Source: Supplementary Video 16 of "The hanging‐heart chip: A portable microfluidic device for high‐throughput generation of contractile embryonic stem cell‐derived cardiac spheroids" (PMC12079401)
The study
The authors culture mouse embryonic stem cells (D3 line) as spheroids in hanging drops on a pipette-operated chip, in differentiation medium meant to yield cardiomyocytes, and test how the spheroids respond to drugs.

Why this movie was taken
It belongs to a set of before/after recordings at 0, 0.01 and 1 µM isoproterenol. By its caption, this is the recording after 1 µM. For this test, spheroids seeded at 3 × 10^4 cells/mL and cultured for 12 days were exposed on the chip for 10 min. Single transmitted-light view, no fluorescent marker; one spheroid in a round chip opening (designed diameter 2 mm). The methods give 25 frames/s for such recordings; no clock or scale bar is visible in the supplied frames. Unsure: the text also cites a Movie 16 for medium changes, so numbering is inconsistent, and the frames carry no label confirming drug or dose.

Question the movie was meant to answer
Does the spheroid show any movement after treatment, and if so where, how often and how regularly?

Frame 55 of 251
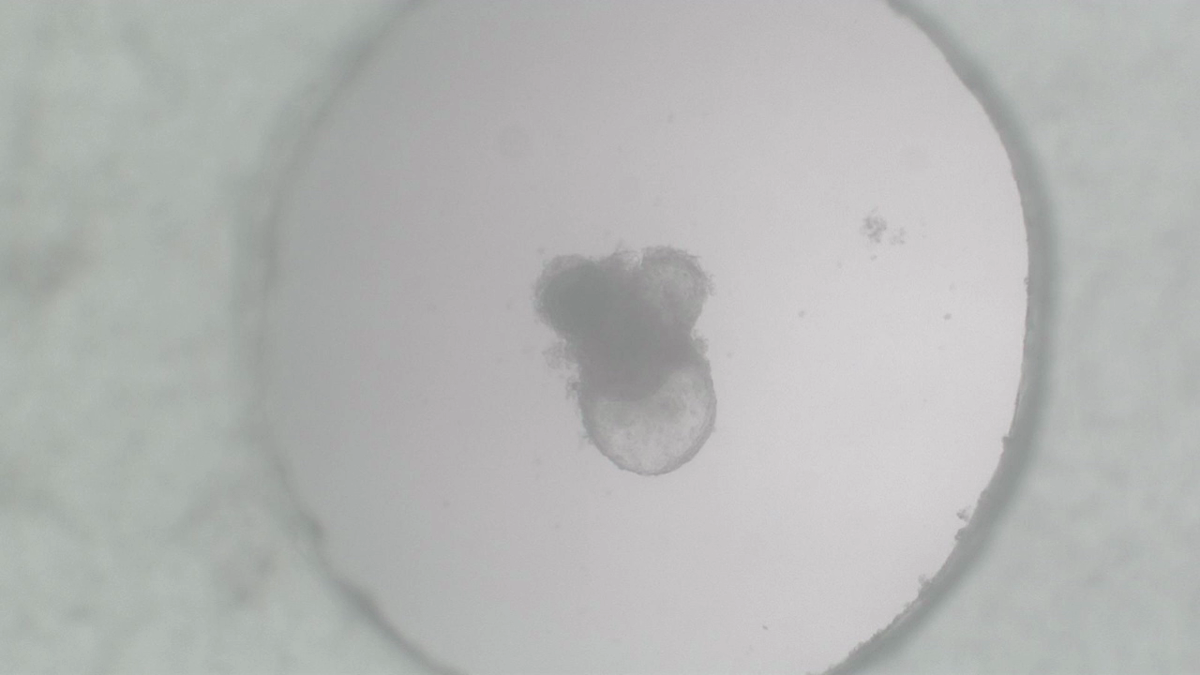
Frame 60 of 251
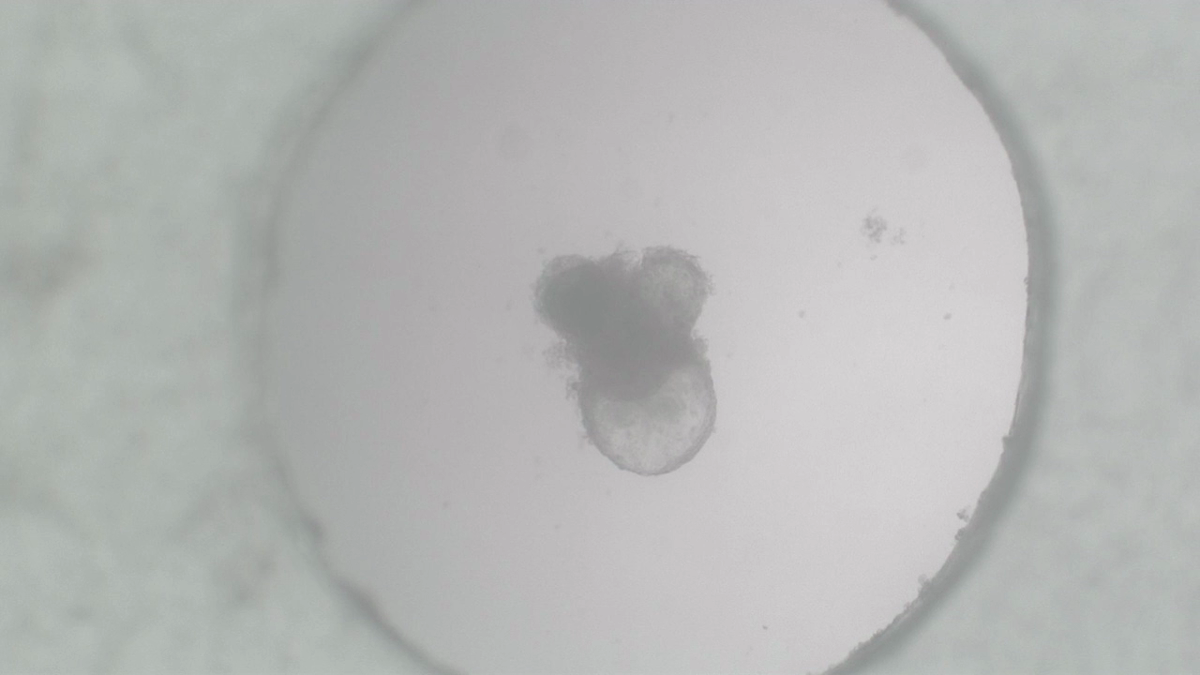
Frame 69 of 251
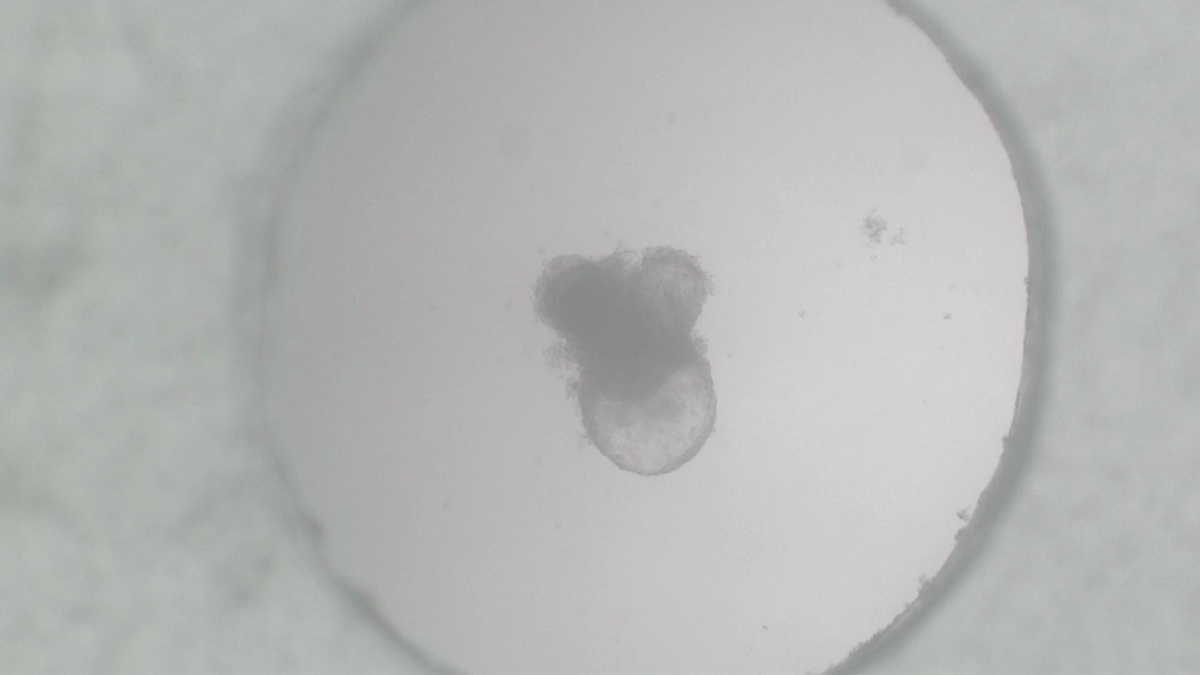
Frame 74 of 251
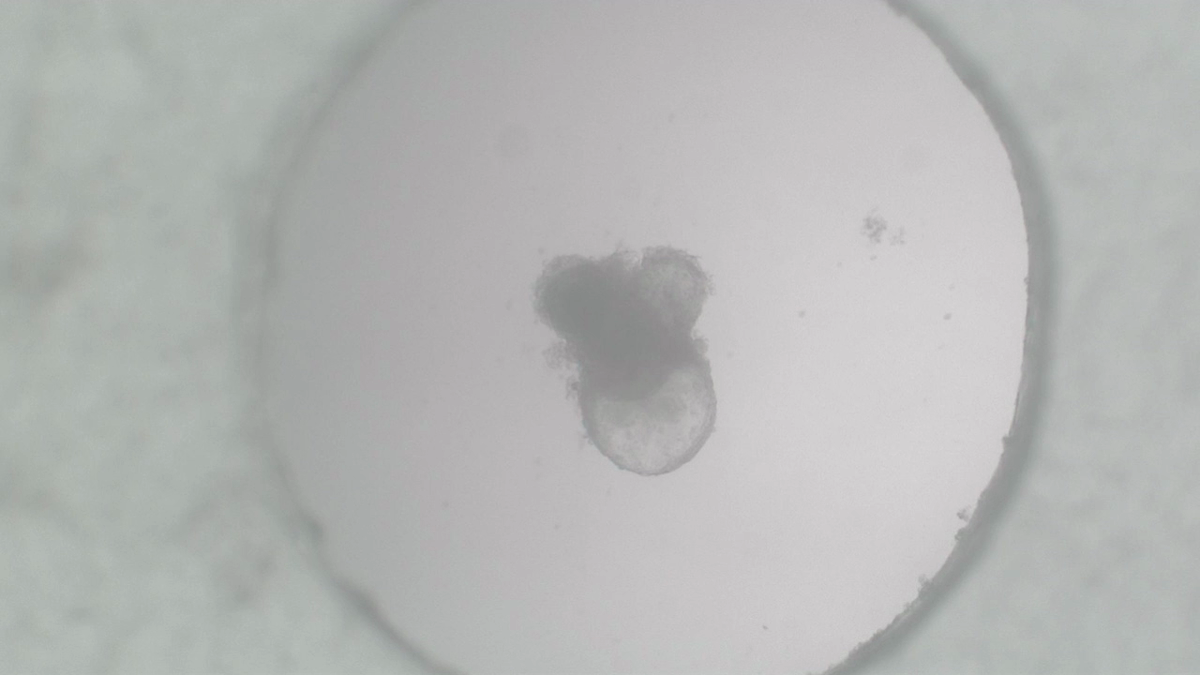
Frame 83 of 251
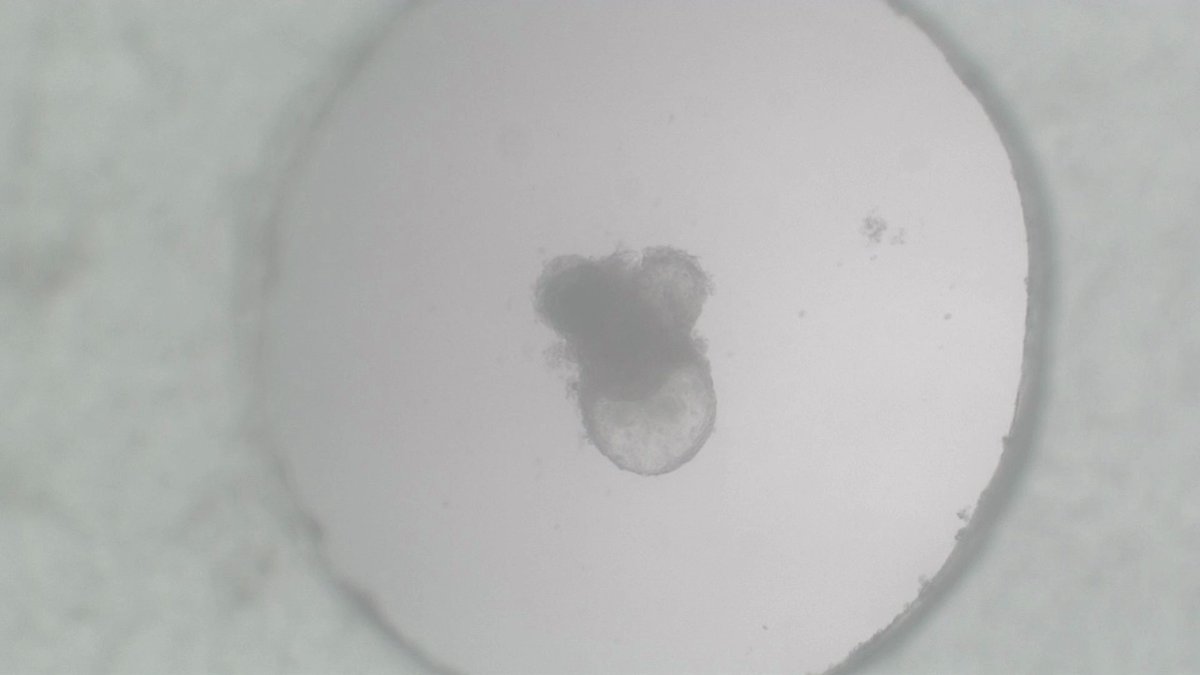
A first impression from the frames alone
Unequal beat intervals fit a 3:4:4:4 pattern, as if a pacemaker at about 2 per second were only intermittently driving the visible muscle. The recorded beat peaks (frames 31, 66, 117, 166, 213) give intervals of 35, 51, 49 and 47 frames. Dividing the total of 182 frames into 15 equal steps gives about 12.1 frames (0.49 s at the stated 25 frames/s, about 2.06 per second). The three middle beats fall within about 1.5 frames of that grid at 3, 7 and 11 steps. The notes report that what looks like the same body beats at about 2.0 per second in another recording. One reading is that pacing cells still fire near that rate and most impulses fail to reach the muscle (4:1, once 3:1, exit block), rather than the pacemaker itself slowing. This is inference: four intervals with a freely fitted grid are weak evidence, individual intervals imply steps from 11.7 to 12.8 frames, and ordinary irregular pacing fits too. It would nevertheless explain both the slow rate and the one short interval.

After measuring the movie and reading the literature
Irregular slow beats, but no hidden pacemaker grid
The five unevenly spaced beats of this one spheroid are real and very probably come from before the drug rather than after it, and an earlier interval plotted in the paper breaks the idea of a strict hidden 2-per-second pacemaker with missed beats.

The cause of the uneven rhythm cannot be tested: there is one spheroid, six intervals, and no voltage or calcium signal. What can be tested is the proposed grid, and it is not supported.

The observation holds. Five of five beats are real, with half-rise intervals of 1.39, 2.05, 1.93 and 1.92 s. Five of five companion movies beat regularly instead.

The 3:4:4:4 reading looked better than chance only when the base was fixed at the body's later cycle of 0.495 s (p = 0.038); with a free base p = 0.22. The paper offers two more intervals. In Figure 5a, '1 µM_before', the last four of six peaks match four of this movie's five beats after one shift of 3.32 s (SD 0.013 s), a chance of about 1 in 1000. The fifth falls outside the panel. The shift predicts a beat about six frames before the movie begins, and the first frames do show a relaxation tail of the right size. The extra intervals are 1.44 s, near three steps, and 2.27 s, which is 4.59 steps. With six intervals p is 0.10 (fixed) or 0.17 (free), and no base from 0.40 to 0.60 s brings all six within 0.13 s of a multiple.

Nothing moves between beats. Seven of eleven predicted silent moments were testable; their mean signal was -0.3% of a beat, while injected 2% beats were recovered. At 2.02 Hz, 1 of 832 blocks stood out, against 276 in s009. Silent electrical firing remains possible.

The file is captioned 'after 1 µM' but is very probably 'before'. The same body is in s009 (image correlation 0.94), captioned 'before 0.01 µM'. After allowing for its repeated frames, its cycle equals that of panel '1 µM_after'. One result goes against this: no simple square region reproduced the panel's spike size or height order, and the figure showing the authors' region could not be displayed. If the swap is right, this body went from about 33 irregular to 121 regular beats per minute, as isoproterenol should make it, and there is no drug-induced slowing to explain.

Ordinary irregular automaticity before treatment is the best explanation, by inference. Slow, variable cluster beating is known (PMC8178324), and exit block relieved by isoprenaline exists in a model (PMC3918845). The paper plots this rhythm without discussing it. What is left is a caution about two movie captions.

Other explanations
1. Intermittent exit block of a steady ~2 Hz pacemaker (about 6%). For: 4 of 4 movie intervals lie within 0.20 step of an integer, fixed-base p = 0.038; the same body later beats at 2.02 Hz. Against: 1 of 6 intervals, 2.27 s, is 4.59 steps, 0.20 s off, when s009 varies by only 0.017 s; the 2.02 Hz rate was probably reached under isoproterenol, and an untreated pacemaker would be expected to be slower (established knowledge). Silent electrical firing is untested.
2. Exit block with variable delay or a drifting pacemaker (about 6%). Would absorb any interval series, so untestable here.
3. Two coupled pacing groups giving ~1.4 s and ~2 s intervals (about 5%). 2 of 6 intervals are 1.4 s, 4 of 6 are 1.9-2.3 s; only one moving component was found.
4. Caption correct and drug slowed beating (about 3-5%). Against: beat-time match, tail, Fig. 5a/b. For: panel spike sizes not reproduced.
5. Flicker, compression or repeated frames: excluded for the 5 beats.

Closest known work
Nearest: PMC12079401 (source, opened): plots the rhythm in Fig. 5a without interval analysis. 
PMC8178324 (opened): clusters of mouse primary and human ES cardiomyocytes beat more slowly than most constituent cells, variation not always reduced; two joined clusters took 2.49 ± 0.38 s, longer than either. Same: slow, variable clusters. Differs: no drug, no integer grid in the passages read.
PMC6773847 (opened): beat rate variability in human ES/iPS cardiomyocytes, electrical recording.
PMC3918845 (opened): sinoatrial model; weak coupling or mutation gives block, isoprenaline can restore pacing. Same idea as the reader's mechanism; model only.
PMC10750401 (opened): model, slower module leads at rest, faster under beta-adrenergic drive.
PMC10915086, PMC8721037 (opened in part): nothing on integer-multiple intervals in the passages read.
Left as new: no biological finding; only the probable caption swap of videos 13 and 16.

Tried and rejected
Whole-frame difference trace: beats hidden by compression pattern and flicker. First s009/s005 analysis spoiled by a black last frame, repeated without it. Concealed beats by template and blockwise spectra with s009 as positive control: none. Fixed and free bases, two nulls. Square-region brightness did not reproduce the panel's spike size or order. Supplementary Fig. 9 could not be shown. Matching s012 to s005 by image was inconclusive (0.83), so no claim on the 0.01 µM pair. Literature searches: checks.

